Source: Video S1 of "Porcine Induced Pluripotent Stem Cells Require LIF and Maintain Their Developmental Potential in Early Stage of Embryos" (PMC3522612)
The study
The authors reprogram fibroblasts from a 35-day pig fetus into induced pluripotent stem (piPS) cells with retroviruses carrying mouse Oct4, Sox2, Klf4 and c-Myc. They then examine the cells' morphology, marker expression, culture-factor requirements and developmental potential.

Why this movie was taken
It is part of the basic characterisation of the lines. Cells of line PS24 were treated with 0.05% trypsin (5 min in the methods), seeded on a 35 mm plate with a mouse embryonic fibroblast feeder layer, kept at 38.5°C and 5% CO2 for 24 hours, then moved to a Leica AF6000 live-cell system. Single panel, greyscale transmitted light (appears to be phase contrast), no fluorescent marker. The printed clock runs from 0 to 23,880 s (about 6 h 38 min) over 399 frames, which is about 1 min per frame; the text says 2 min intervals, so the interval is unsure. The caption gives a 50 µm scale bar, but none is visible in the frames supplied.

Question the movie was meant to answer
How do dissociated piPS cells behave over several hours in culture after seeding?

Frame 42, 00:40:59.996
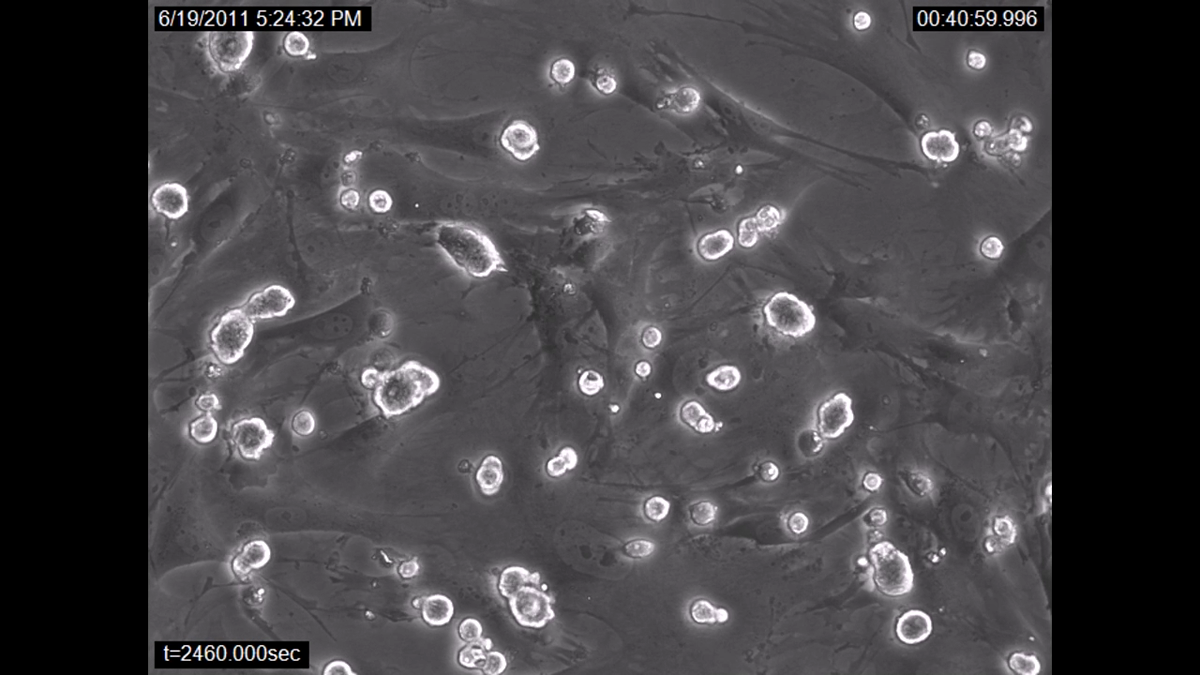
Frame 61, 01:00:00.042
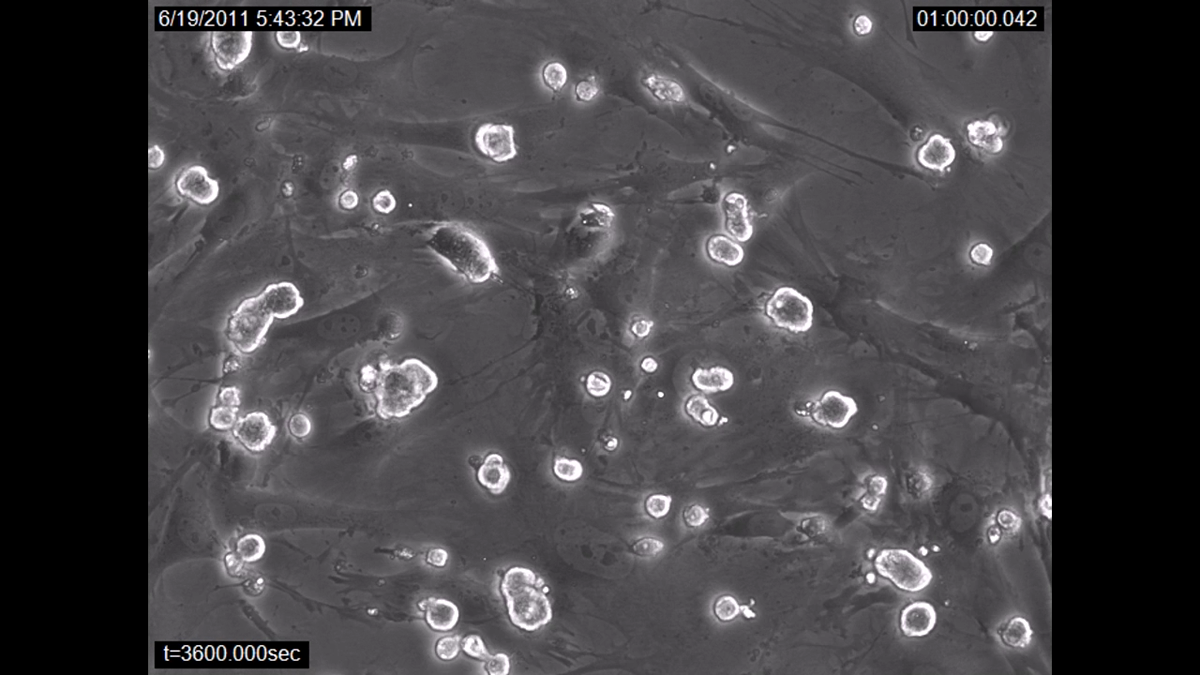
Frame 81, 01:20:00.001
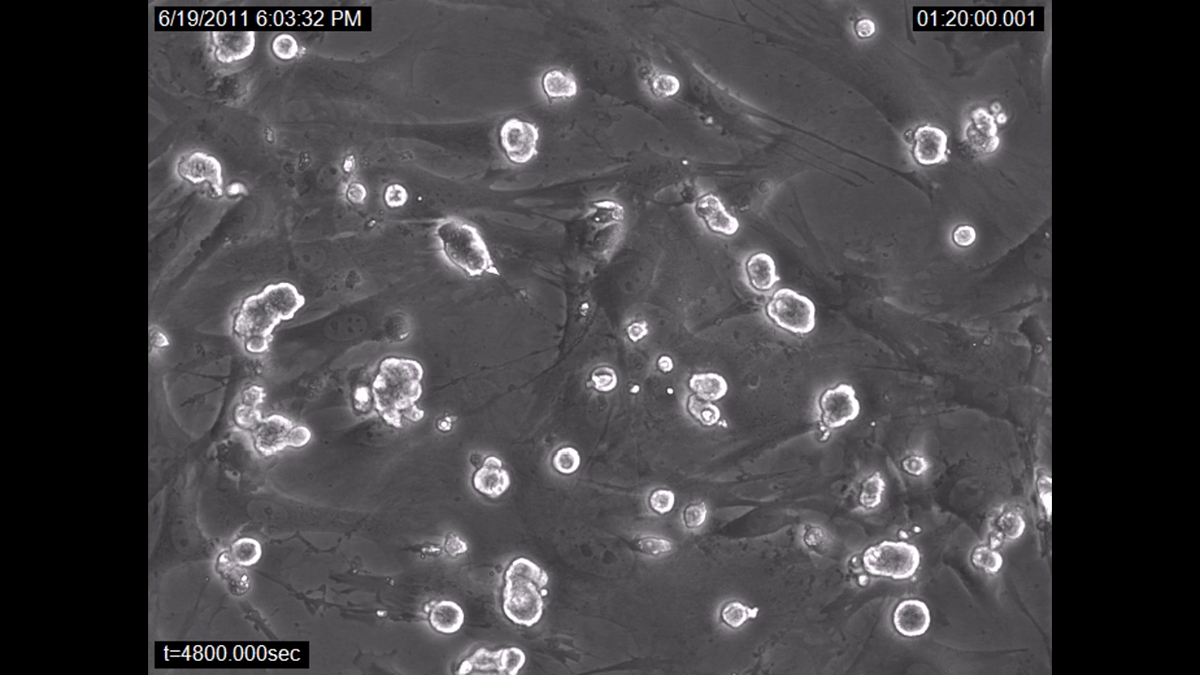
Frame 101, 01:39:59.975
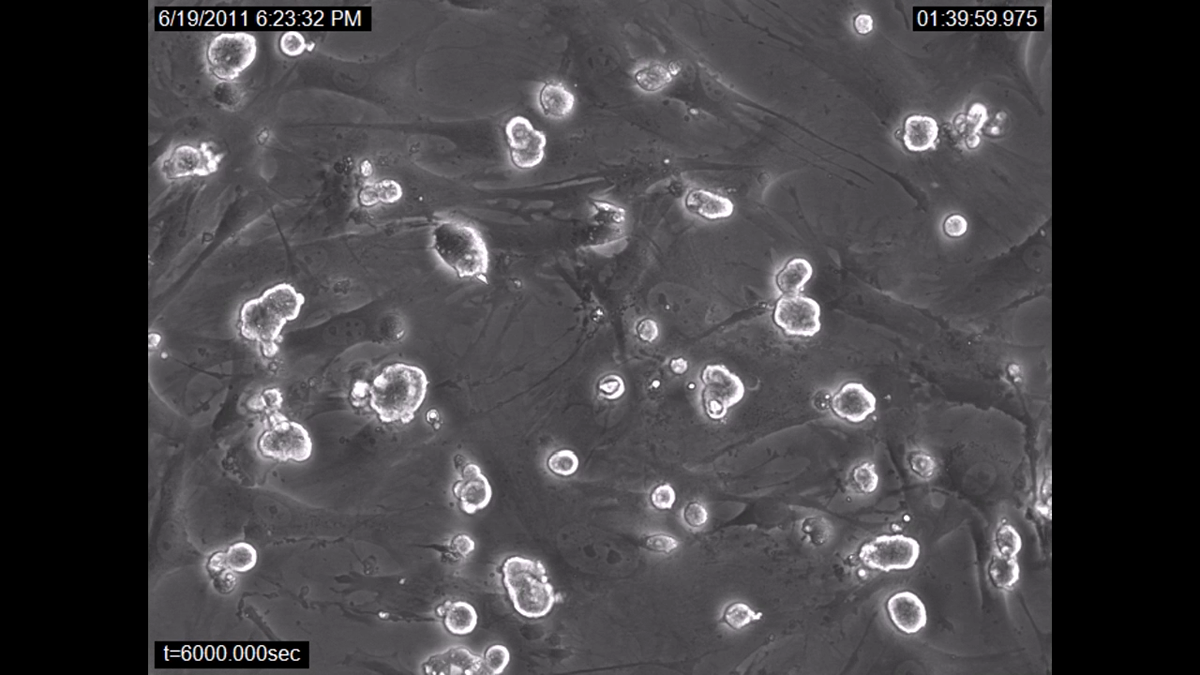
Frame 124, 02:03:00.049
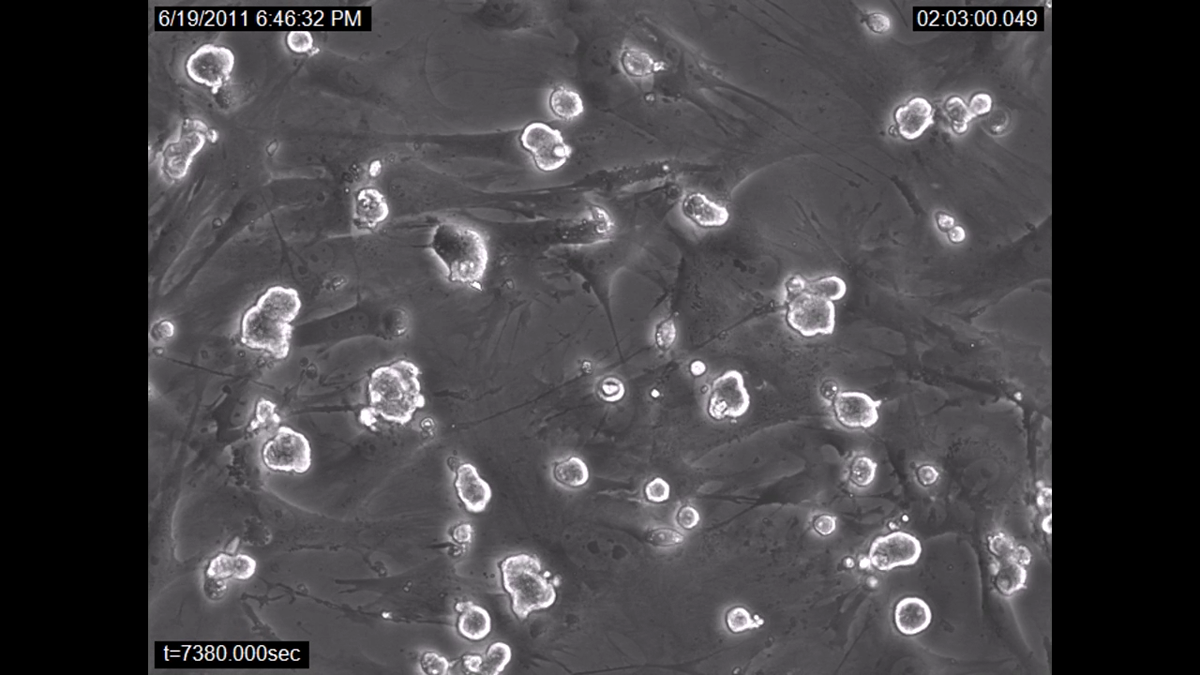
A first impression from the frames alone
A cell with a dense body inside a clear compartment survives for about six hours, docks, and ends as an expanding thin-walled sphere. Seen: a round cell with no obvious compartment in the first 20 min shows an internal slit or wedge by about 0:34 and a dense body in a clear ring by 0:41. The body changes from a wedge or crescent to a compact bright dot by about 3:00-3:47, then looks larger and less refractile at about 4:05-4:27. After docking, probably the same cell becomes a clear sphere with a few granules that widens to 6:38. Inference: candidates are cell-in-cell structure (entosis or engulfment of a dying neighbour) with slow breakdown of the inner body, a giant vacuole displacing the cytoplasm, or slow osmotic swelling before lysis. Established knowledge: detached epithelial cells with strong cadherin adhesion and high contractility can undergo entosis, and these conditions resemble those here. A structure that persists for hours and can still dock differs from ordinary rapid apoptosis.

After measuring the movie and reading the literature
A stem cell may carry another cell inside
In this movie one round pig stem cell (1 of 15 followed) splits internally into a shell and an inner body within about three minutes without any second cell visibly entering, carries the shrinking body for hours while it moves and touches colonies, and then probably balloons into a clear sphere.

The decisive test, two nuclei and two membranes, cannot be run on this unlabelled movie, so what follows is a firm observation with an open cause. Of 15 round objects followed from the start, one turned into a shell around a lasting inner body.

The first reader saw this correctly but dated it late. The interior is smooth until frame 20-21; a dark forked cleft opens at frames 22-24, about 21-23 minutes into filming. No comparable second cell arrives. A small knob is drawn in just before, but it is far smaller than the inner body, and a small satellite is outside minutes later. Radius goes from 11.05 to 11.85 px, about 1.2-fold in volume. The bright body then falls from about 110-136 to about 50 px² by frames 200-230 as the clear area grows. At frames 244-256 the body turns paler with a grey centre, and its measured area rises again; the outer part becomes a thick crescent that deforms and stretches between two colonies. A thin-walled sphere with two inclusions is left by frame 366 and enlarges. Two short stretches of contact are ambiguous; identity to the end is about 80%.

My leading reading is a cell-in-cell pair made before filming, its inner member shrinking in a vacuole (about 45%). The thick active shell around a separate shrinking body supports this. The cell was large at the start, but that is weak: three equally large neighbours formed no lasting inner body. A giant vacuole in one cell (about 33%) fits the lack of entry and the volume gain; slow death of one cell is less likely (about 15%). Another isolated cell develops a similar cleft late, and a dying cell becomes rimmed by its neighbour early, so uptake is plausible here but not shown for the target. Splices, jumps and focus do not explain it.

The nearest paper opened describes entosis in tumour cells in the same order: apposition, shrinkage, degradation over hours. Mouse ES cells enter other cells this way, and embryonic cells take up dying neighbours. What would be new is only the cell type and the fine timing. The source paper uses the movie to say that cells aggregate; no passage found, and none of Figs 1, 3, 4, S2 or S4, shows internal bodies. Mixing two membrane colours and a nuclear dye, filmed from seeding, would decide.

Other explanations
1. One cell with a giant fluid vacuole that leaves nucleus and cytoplasm as an island: about 33%. For: no entry; volume gain as space appears; final sphere with one smooth nucleus-like vesicle plus granules. Against: forked cleft in about 2-3 min; body shrinks, then changes texture abruptly at 244-250.
2. One dying cell whose condensed contents retract from its membrane, with terminal swelling: about 15%. For: the knob at frames 2-19 may be a bleb; final ballooning; cell 12 shows a mottled interior too. Against: thick shell with active reshaping hours later (frames 250-345).
3. Engulfment of the small satellite during filming: under 5%. It is far smaller than the inner body, and one is outside again from about frame 27-30.
4. Two cells stacked in depth, or a focus or halo effect: under 5%. The ring lasts over 3 h while the cell travels about 90 px, and 14 of 15 tracked neighbours and the target under the same optics give no other lasting ring-and-body.
5. Identity swap at docking: about 20%, for the final sphere only.

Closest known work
Nearest: PMC5624876 (opened), entosis in adherent A431 and MCF7 cells; five stages of about 1, 7, 3, 3 and >24 h; inner cell first tightly apposed, then shrinks in the vacuole and degrades (9 of 13; 4 escaped). Same: compartment, shrinkage over hours. Differs: human tumour lines, cell-in-cell proved by electron microscopy. Left as new, if two cells are present: porcine iPS cells, a minute-scale record of the gap opening, and a host that probably balloons.
PMC5101832 (opened): mouse ES cells enter mesenchymal cells by entosis, in a large vacuole, then are degraded or released. Same: pluripotent cell involved. Differs: labelled, heterotypic, mouse.
PMC8085119 (opened): mouse blastocyst cells engulf over 20% of apoptotic cells; cites phagocytosed apoptotic material in pig blastomeres. Differs: embryo.
PMC7822940 (opened): vacuole acidification with inner-cell death in MCF10A.
PMC5037808 (opened): review of apoptosis in porcine pluripotent cells; dissociation-induced death; blastomere phagocytosis; no cell-in-cell passage returned for piPS.
Abstracts only: PMC10907354, PMC5505699, PMC2500174.

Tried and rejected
Ring-dot detector: 4,027 hits, mostly colony texture and debris, not usable as a count. Stricter survey of isolated round cells: 0 of 14 cleft in frame 1; later only the target plus one borderline hit at (605,82), frame 40; it missed the target at frames 120 and 240, so it undercounts. Replaced by tracking 15 cells forward, with track losses by merging. Auto-fit radii at frames 100 and 120 were false. Hough fit of the final sphere was noisy and replaced by edge fits. First drift and radius scripts failed. Size as evidence for two cells: tested and mostly rejected, as 0 of 3 equally large tracked objects formed a lasting inner body. The ring at (1030,525), frames 198-212, lies in a cluster and may be overlap.

